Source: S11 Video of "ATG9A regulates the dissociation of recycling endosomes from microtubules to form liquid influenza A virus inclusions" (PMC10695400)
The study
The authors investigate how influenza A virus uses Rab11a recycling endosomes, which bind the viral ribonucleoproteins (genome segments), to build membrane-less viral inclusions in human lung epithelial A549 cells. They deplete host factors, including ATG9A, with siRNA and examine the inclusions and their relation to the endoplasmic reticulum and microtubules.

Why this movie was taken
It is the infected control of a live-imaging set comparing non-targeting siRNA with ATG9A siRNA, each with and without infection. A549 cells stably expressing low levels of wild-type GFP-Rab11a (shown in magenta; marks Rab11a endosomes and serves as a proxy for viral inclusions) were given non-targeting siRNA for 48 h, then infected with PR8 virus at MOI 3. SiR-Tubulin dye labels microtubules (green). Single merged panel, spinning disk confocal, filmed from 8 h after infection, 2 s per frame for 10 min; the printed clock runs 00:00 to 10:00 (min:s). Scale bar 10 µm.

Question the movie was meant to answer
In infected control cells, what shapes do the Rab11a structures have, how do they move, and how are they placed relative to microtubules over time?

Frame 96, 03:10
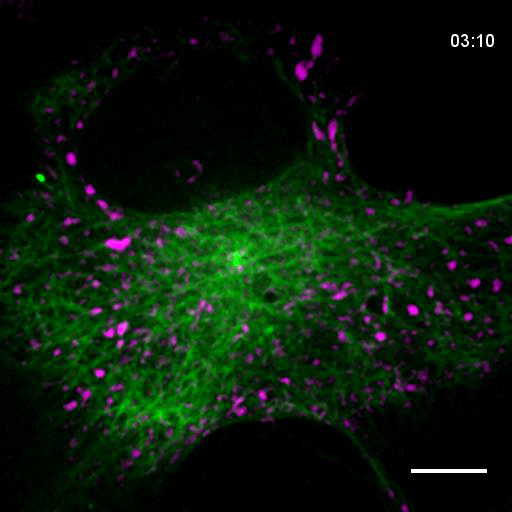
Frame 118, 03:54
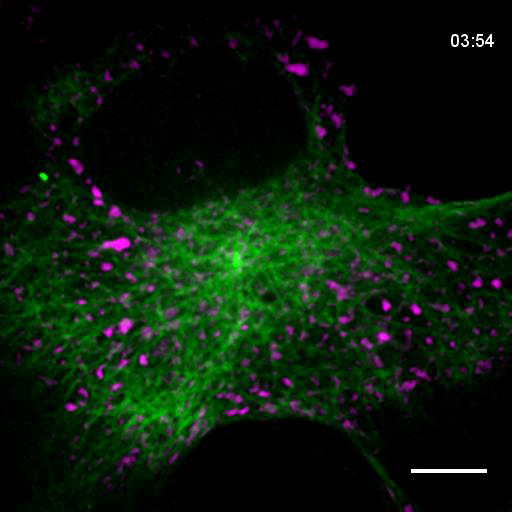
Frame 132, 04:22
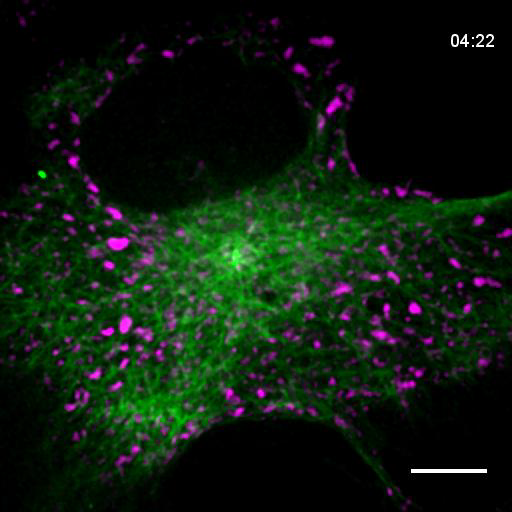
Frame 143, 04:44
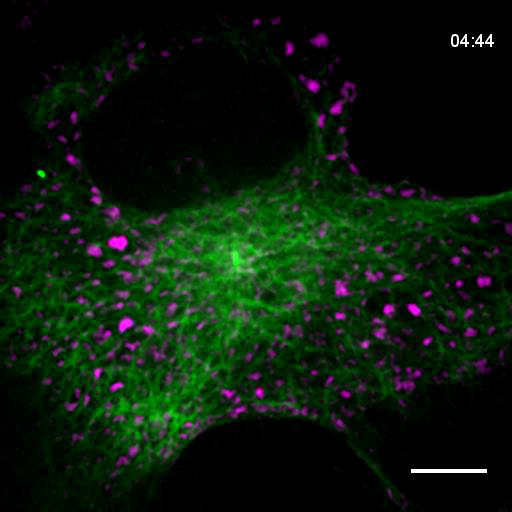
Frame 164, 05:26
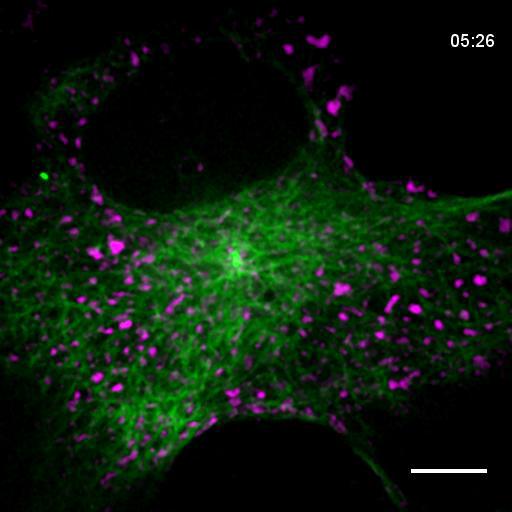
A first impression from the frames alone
A second Rab11a loop, about 2 µm across, stays open for tens of seconds and then leaves two parallel rods. Frames: Rab11a forms a hooked body near 03:54 and a hollow loop at 04:00, 04:16 and 04:22. It is an arch at 04:34 and two short parallel rods by 04:44-04:50. The notes describe only the brief ring beside the nucleus at 04:44, so this is a separate and longer-lived example in a different region. Established: influenza Rab11a inclusions are described as clustered vesicles near ER, and autophagy-type membranes can cup their contents. Inference: the Rab11a membrane may wrap an unlabelled organelle, or outline an ER loop or a swollen endosome. The later paired rods look like the two sides of an opened loop. A chance circle of puncta is possible but less likely given the repeated hollow shape.

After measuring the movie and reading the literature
A briefly looped influenza-cell endosome, probably ordinary remodelling
In one flu-infected cell, Rab11a-labelled material beside a bright body bends into a small loop that is clearly closed for about 12 seconds and then separates into pieces; lasting loops in this cell are no commoner than a chance-overlap control gives.

One Rab11a loop (one event, one cell) does appear toward the lower-left periphery of this infected control cell, where the first reader placed it. What makes it is untested: no ER, lysosome, LC3 or vRNP label is present, and one optical plane cannot show whether the rim is continuous.

Every frame from 96 to 155 was examined. The story starts before the reported frames. A hooked Rab11a body lies beside a brighter compact body, a thin link joins them at frame 105, and the hook becomes a C. A faint ring shows at 121-123. The convincing closed oval is at 129-134, with a weaker one at 137-139. At 140 it parts into a lump and a rod, at 143-147 there are two short near-parallel rods, and by 150-155 rounder puncta.

Hole depth shows closure is intermittent: deep for six consecutive frames, about 12 s, and shallow or absent in several frames from 116 to 128. "Open for tens of seconds" holds only for an on-and-off loop shape. Outer size is about 1.9 x 2.5 µm. The best still, 04:22, coincides with a field-wide flash, though its neighbours confirm the ring.

Counts do not call for a special cause. Overlaying the movie on a shifted, delayed copy makes lasting loops from unrelated objects: 4-14 tracks in sparse cytoplasm against two observed. That is an upper bound, because density doubles. In the other direction, scrambling puncta within frames gives about half the observed loop rate. Together they leave chance contact possible and show no excess of lasting loops. Enclosed pockets also occur in all three matched movies scored, mock cells included, but the four inspected by eye are crowded-label gaps.

Wrapping of an organelle has weak support. A tubulin-poor spot is clear at the loop position afterwards, but tubulin there was not low before the loop, the dark point wanders, and 16 other tubulin-poor spots show no clear Rab11a enrichment. A swollen endosome fits poorly with a hook that closes and gaps again. Rab11a signal declines before and after the loop, so some of the "opening" may be material leaving the plane, and true fission is not shown.

The best account, inferred at about 65%, is ordinary bending, contact and separation of Rab11a material. The source text describes hopping and likely fusion and fission in this movie without mentioning loops, and Fig 6A shows another region and time. The 2019 paper already describes easily deformed, fusing and splitting inclusions. What remains new is one descriptive example, of low interest without organelle labels and three-dimensional imaging.

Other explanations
1. Independent bodies that line up briefly, no physical link: about 15%. FOR: loop counts and intermittent closure. AGAINST: continuous C-shaped rim over many frames and more loops than in-frame scrambling gives.
2. Rab11a material draped around an unlabelled microtubule-excluding organelle: about 12%. FOR: tubulin-poor area near the loop and a clear one on its position afterwards. AGAINST: tubulin at the hole centre was not low before the loop (32 v 28, 26 v 30, 30 v 33); the dark minimum wanders (x 71-83); Rab11a around 16 tubulin voids is 18.3 against 14.9 in control points, control SD 9.2; no organelle label, so the direct test cannot be run.
3. Swollen endosome with Rab11a on its limiting membrane: about 5%. FOR: closed rim at 129-134. AGAINST: starts as a hook and C, gapped at 124 and 128, uneven rim.
4. Autophagic cup: about 2%. No LC3 or ATG label here. The authors saw no significant LC3-II change in their conditions and argue against full autophagy, which does not test this object.
5. Display or compression artefact: about 1%. Ring seen in six consecutive frames, though frame 132 is brightened.

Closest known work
Nearest opened: PMC6456594 (opened by keyword, Nat Commun 2019): influenza inclusions deform easily, fuse, split and round up again in live imaging. Same in kind; left as new here is only the description of one transient loop (n=1).
PMC10695400 (source, opened in parts): same movie; moving Rab11a structures with likely fusion/fission; no loop named in the passages read.
PMC12286409 (opened by keyword, PLoS Biol 2025): larger, irregular RAB11A puncta in infected cells, ATG16L1/PI4P at the ER; no loop in the passages read.
PMC5680169 (abstract only): Rab11 on tubulated ER and coated vesicles by electron microscopy; not live.
PMC12550032 (abstract only): membrane platforms for vRNP clustering by cryo-tomography; different scale.
PMC10124863 (abstract only): ring or horseshoe-shaped prevacuolar compartments in Neurospora; similar shape, other organism and organelle.

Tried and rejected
- Per-frame hole depth: finds the event, shows it intermittent.
- First loop scans: one gave no output; the next had a linking fault that lost track starts, so its track counts are discarded (its per-frame detections are unaffected). Fixed; the detector recovers the event at 127-134.
- In-frame scrambling: observed about 1.9x scrambled in main and 2.2-3.0x in S12-S14; goes against pure chance, but mostly detects non-point shapes.
- Shifted, delayed overlay: no excess of lasting loops; doubles density, so an upper bound.
- Tubulin in the hole during the loop: unusable, JPEG colour bleed (67.7 under bright magenta against 29.6 nearby).
- Dark-spot rank of 0.3%: not relied on, picked minimum.
- Rab11a around other voids: no clear enrichment.
- Condition comparison of loop rates: rejected, one cell each, different density and display scaling.

